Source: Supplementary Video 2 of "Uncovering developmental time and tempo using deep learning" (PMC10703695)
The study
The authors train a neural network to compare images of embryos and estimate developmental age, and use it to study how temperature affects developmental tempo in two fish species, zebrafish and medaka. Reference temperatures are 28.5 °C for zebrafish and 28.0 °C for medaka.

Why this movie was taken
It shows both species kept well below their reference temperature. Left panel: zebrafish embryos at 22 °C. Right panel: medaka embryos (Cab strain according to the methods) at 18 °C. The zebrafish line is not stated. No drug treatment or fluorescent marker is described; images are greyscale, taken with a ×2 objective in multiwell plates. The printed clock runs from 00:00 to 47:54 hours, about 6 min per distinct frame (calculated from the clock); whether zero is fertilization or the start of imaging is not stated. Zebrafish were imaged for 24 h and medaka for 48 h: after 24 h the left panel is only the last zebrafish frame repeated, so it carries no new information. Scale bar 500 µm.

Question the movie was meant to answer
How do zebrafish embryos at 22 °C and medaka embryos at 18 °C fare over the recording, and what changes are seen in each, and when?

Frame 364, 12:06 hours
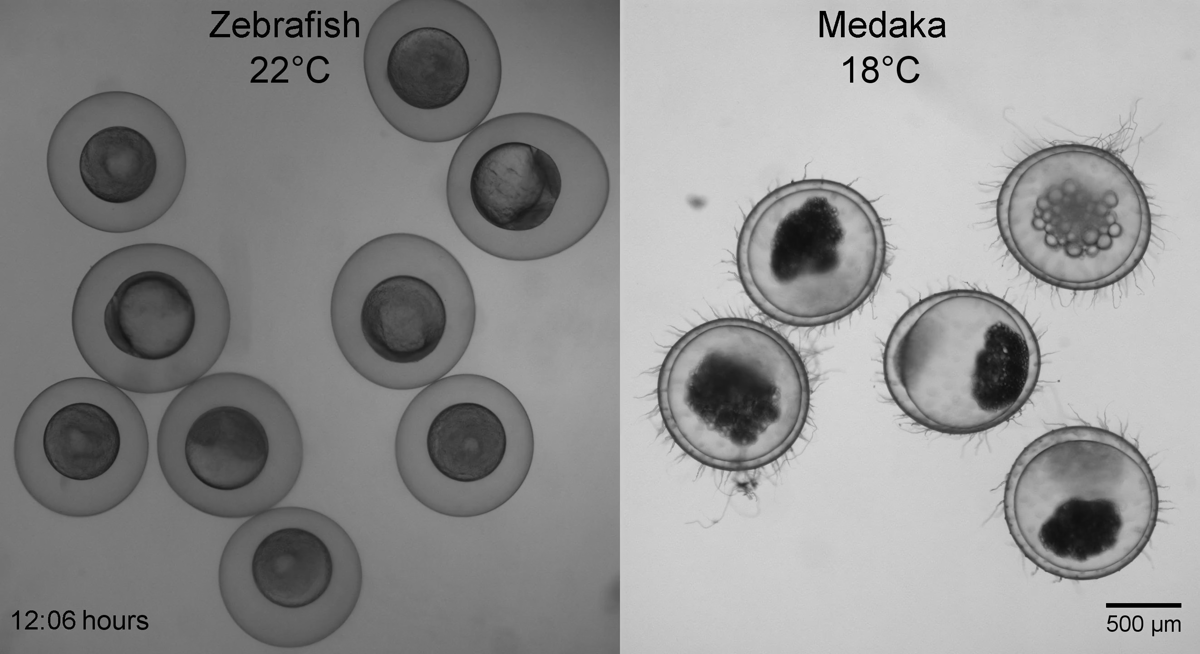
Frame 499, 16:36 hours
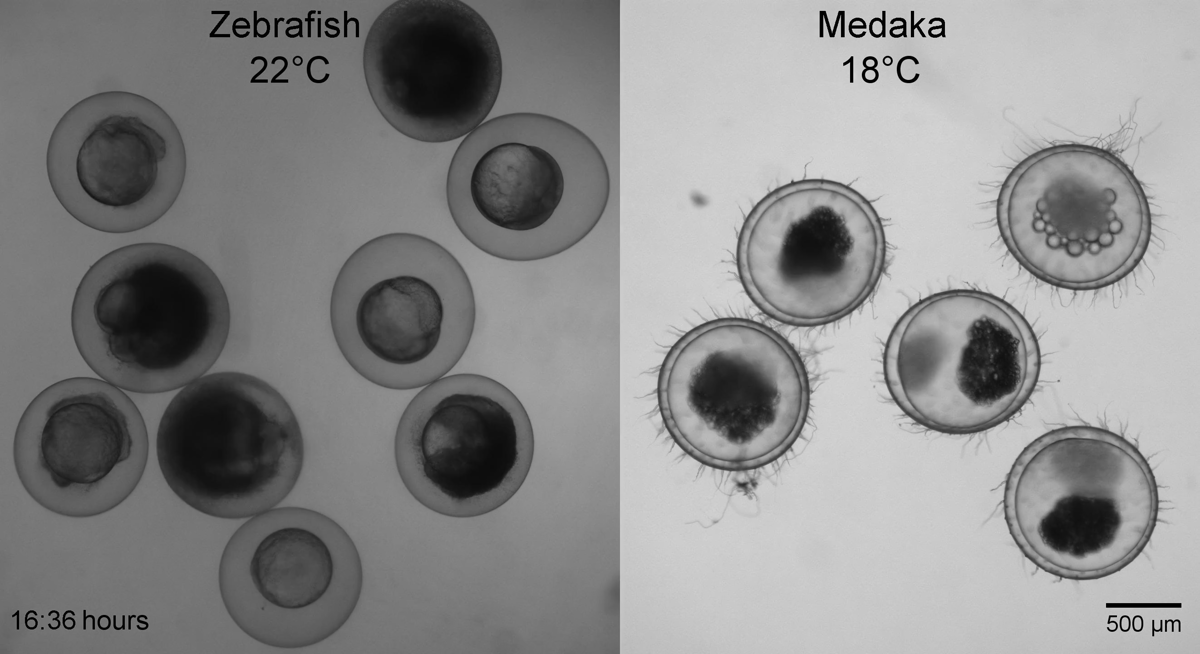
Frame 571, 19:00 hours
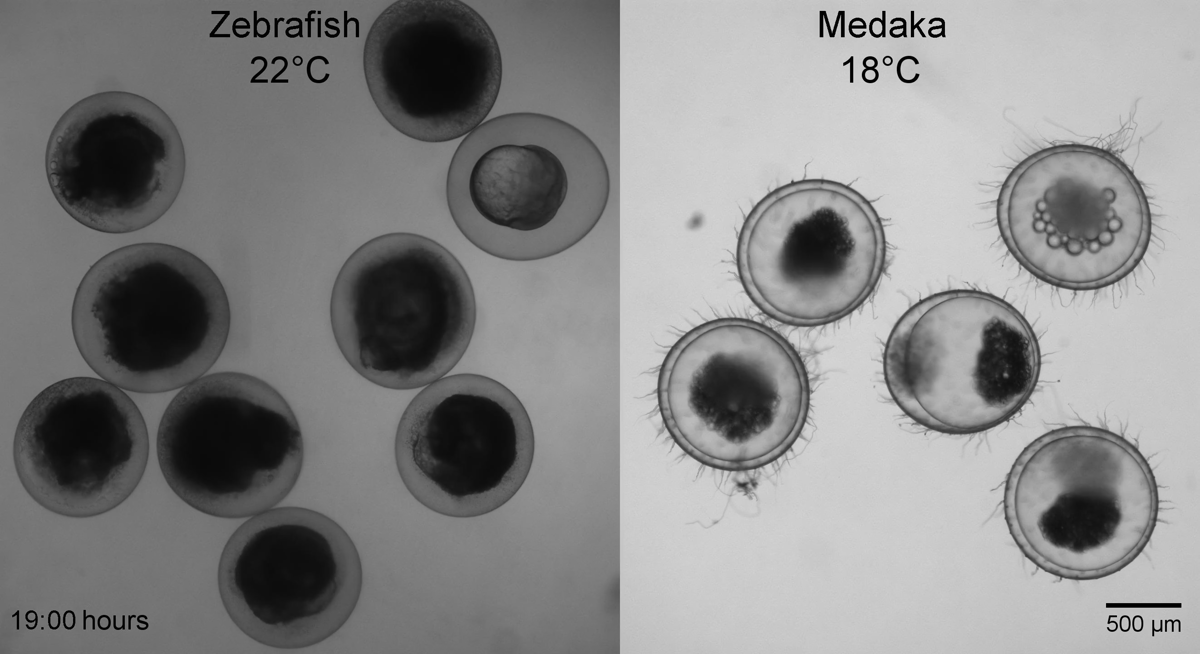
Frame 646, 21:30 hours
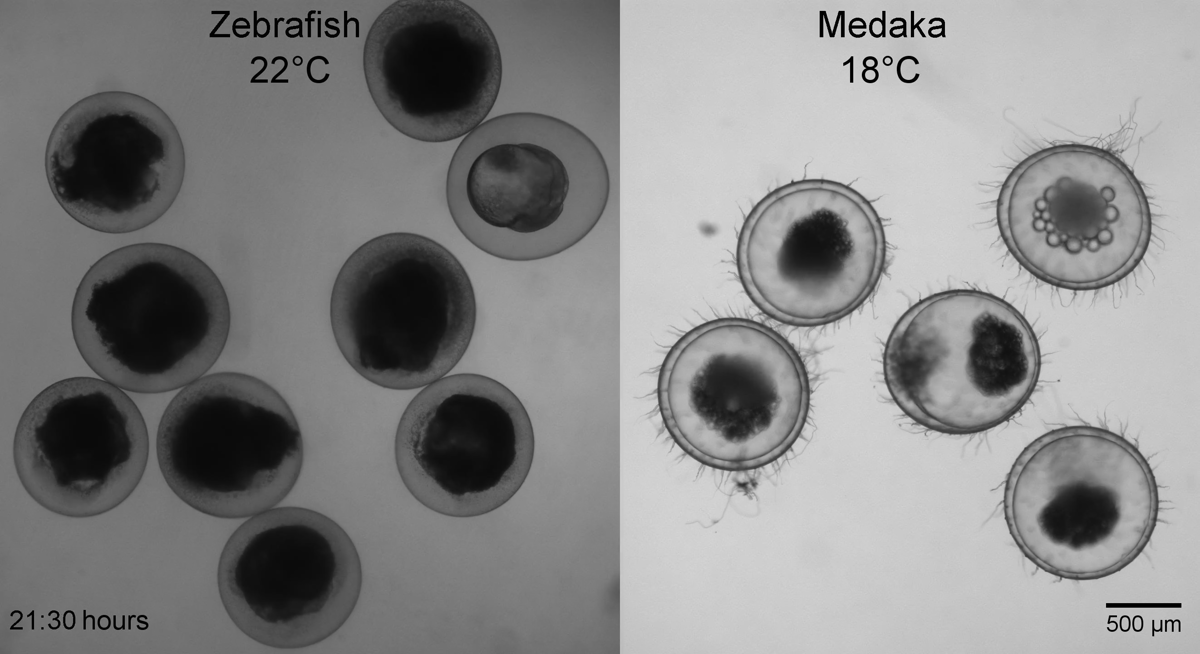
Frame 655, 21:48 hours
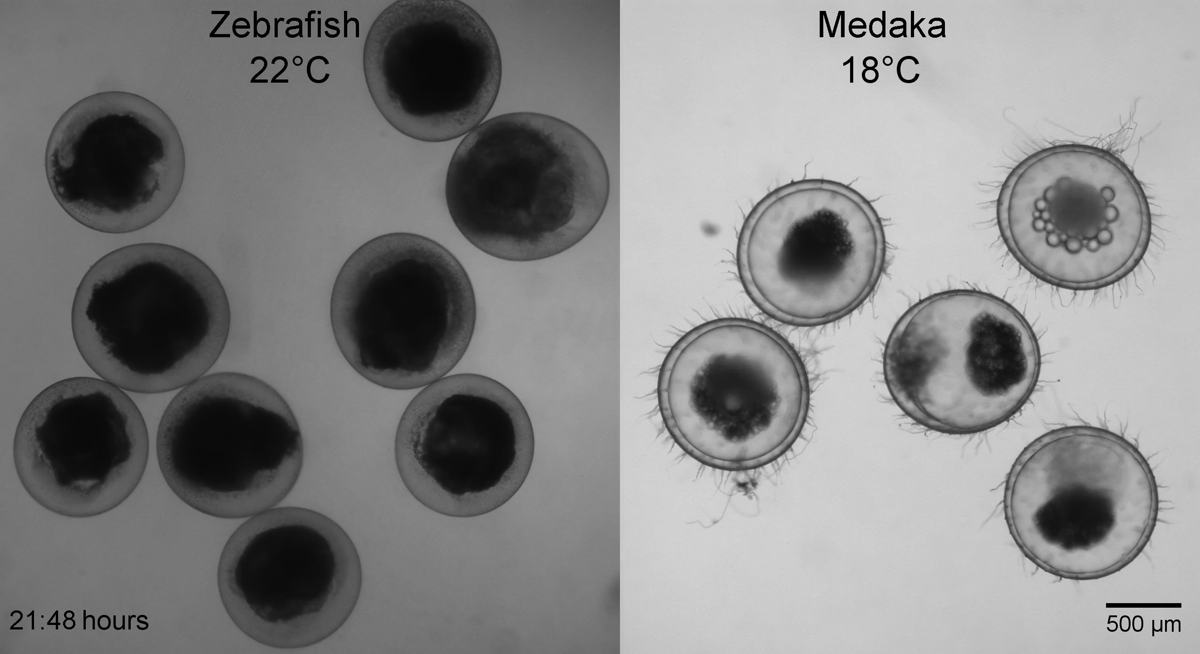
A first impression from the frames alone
The least advanced, still-split zebrafish embryo outlives its siblings, so death may follow epiboly progress rather than time in the cold. Seen: at 12:06 this embryo still has two cell masses and mostly bare yolk, while two other embryos with split caps have merged into continuous sheets. Both repaired embryos are opaque by 16:36, and eight of nine are opaque by 19:00. The unrepaired embryo stays translucent, pinches slowly from about 19:00 and collapses only at 21:30-21:48. Known: margin tension builds as a continuous ring forms around mid-epiboly, and a maternal MAPKAPK2 mutant bursts at half epiboly (PMC2652113). Inference: a split margin may be slower to form a closed contractile ring, which would delay rupture. This weakens the idea in the notes that weak adhesion dating from the split caps is what tears the yolk. If general cold damage or poor eggs were the sole cause, the most abnormal embryo should die early. It is one embryo.

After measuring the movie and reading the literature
Last zebrafish embryo to die had closed up
Of nine zebrafish embryos that all died in the cold, the one that lived longest had started with its cells split into two masses, but the split closed four to five hours before it died, and one such embryo cannot show that being split delays death.

What cannot be tested here comes first: there is no same-clutch control at normal temperature, no second clutch at 22 °C, no image of the margin ring and no manipulation. Cause and mechanism are open.

What is seen: 9 of 9 zebrafish embryos die. The upper-right embryo (B) is last, at 21.7 h; seven collapse at 16.1-17.1 h and one, E, at 18.8 h. At 12:06 B still has a pale wedge between two cell masses. That much of the observation holds.

'Unrepaired' does not hold to the end. Wedge contrast falls from 0.33 at 9 h to 0.15 at 15 h, 0.05 at 17 h and 0.03 at 19 h, at three radii and without an abrupt turn of the embryo. The same measure catches closure in D and G at about 11-13 h. B closed about 4 h late, then lived 4-5 h more. Against a stronger statement: about half the contrast remained at 15 h, when siblings began to fail, so B closed during their deaths, not before.

'Least advanced' is unsafe. Several siblings lie face-on at 12:06. The three comparable side-on (B, C, H) cover a similar 40-50% of the yolk at 13.7-14.7 h (by eye), yet B outlives the others by about 5 h. B then stays near 50% while a notch deepens from about 17 h. In these three, extent does not predict death.

Failure takes more than one form. In 5 of 9 (A, C, F, H, I) sheets or cells lift from the blastoderm before the yolk darkens; 3 of 9 (B, D, E) pinch; G cannot be assigned (by eye). Only 1 of 3 split embryos is late (median 16.5 against 16.9 h, p = 1.0, low power), and E is late without a clear split.

One pattern goes against my reading: in 3 of 3 split embryos collapse comes 5-7 h after half-closure, and the last to close is the last to die. That order has a 1 in 3 chance.

Best reading (about 65%, inferred): lethal cold, perhaps on a weak clutch, with ordinary spread; B's split is incidental. Late closure as a cause of delay: about 10%.

The source states death at 22 °C but plots no zebrafish below 23.5 °C. The nearest paper opened, PMC8585776, describes stalling near 50%, constriction and bursting after yolk rab5ab knockdown. What is left as new is one embryo's timing.

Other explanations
1. First reader's idea in its surviving form (late cap closure delays rupture), about 12%. For: D, G, B die 5-7 h after half-closure, B last in both; B pinches at the margin. Against: E is late without a clear split; 5 of 9 fail first at the blastoderm; ring not imaged; one late embryo.
2. Death tracks epiboly extent, about 5%. Against: B, H, C similar extent, survival 5 h apart; B stays near 50% from about 16 to 20 h (by eye).
3. Two failure modes, early blastoderm shedding and slower pinching, B escaping the first, about 15%. For: the five shedding embryos collapse at 16.1-17.1 h and the two latest (E, B) pinch. Against: D pinches and collapses at 16.1 h; E also bulges material from 17.3 h; classes scored by eye.
4. Egg size or well position, about 3%. Silhouette area does not predict collapse (Spearman 0.27, p = 0.48, n = 9), though E and B have the largest silhouettes. Local temperature not testable.
5. Artefact: late collapse is not one (abrupt, local, with shape change), and wedge closure is not an abrupt turn of the embryo. A slow change in focus or overlap of the lobes could still account for part of the contrast loss.

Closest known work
PMC8585776 (passages opened), nearest: yolk rab5ab knockdown; high-dose embryos never pass 50% epiboly, deep-cell layer folds and detaches from the YSL, a constriction forms, and they burst shortly after (n = 36). Same: B's stall near 50%, pinch, late burst. Differs: knockdown, not cold; no split cap.
PMC2652113 (passages opened): maternal MAPKAPK2 mutants; margin constricts at 50% epiboly and the yolk bursts. Same: pinch then collapse in B and D. Differs: genetic, rapid, fully penetrant; B pinches for about 4 h and 5 of 9 here shed blastoderm first.
PMC10703695 (source, passages opened): same movie; reports death only.
PMC8248263 (passages opened): syne2b loss delays epiboly; no match for burst, lysis, detach, ruptur.
PMC3008747 (title and abstract opening only): cofilin 1 knockdown and EVL/deep-cell adhesion.
Left as new: only that one embryo with a late-closing cap outlived its clutch at 22 °C. Six searches returned no report of that.

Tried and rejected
- Dark-pixel thresholds 0.1 and 0.25: fire on the dark embryo rim; mean intensity used.
- Silhouette area +12% as first failure: A 15.7, F 15.4, H 15.7, B 19.3 h; reports slow deformation in B, not death.
- Wedge contrast as a ratio to bare yolk: unstable at the outer radius (above 1) and at 21 h, when a dark patch enters the reference area; absolute contrast used.
- Wedge contrast at 20-21 h: rises to 0.06-0.09 as the embryo distorts; not read as reopening.
- Polar kymographs of H and C for margin angle: broken by embryo turning; replaced by gridded crops by eye.
- My first wording that B was nearly closed before its siblings failed: withdrawn, since about half the contrast remained at 15 h.

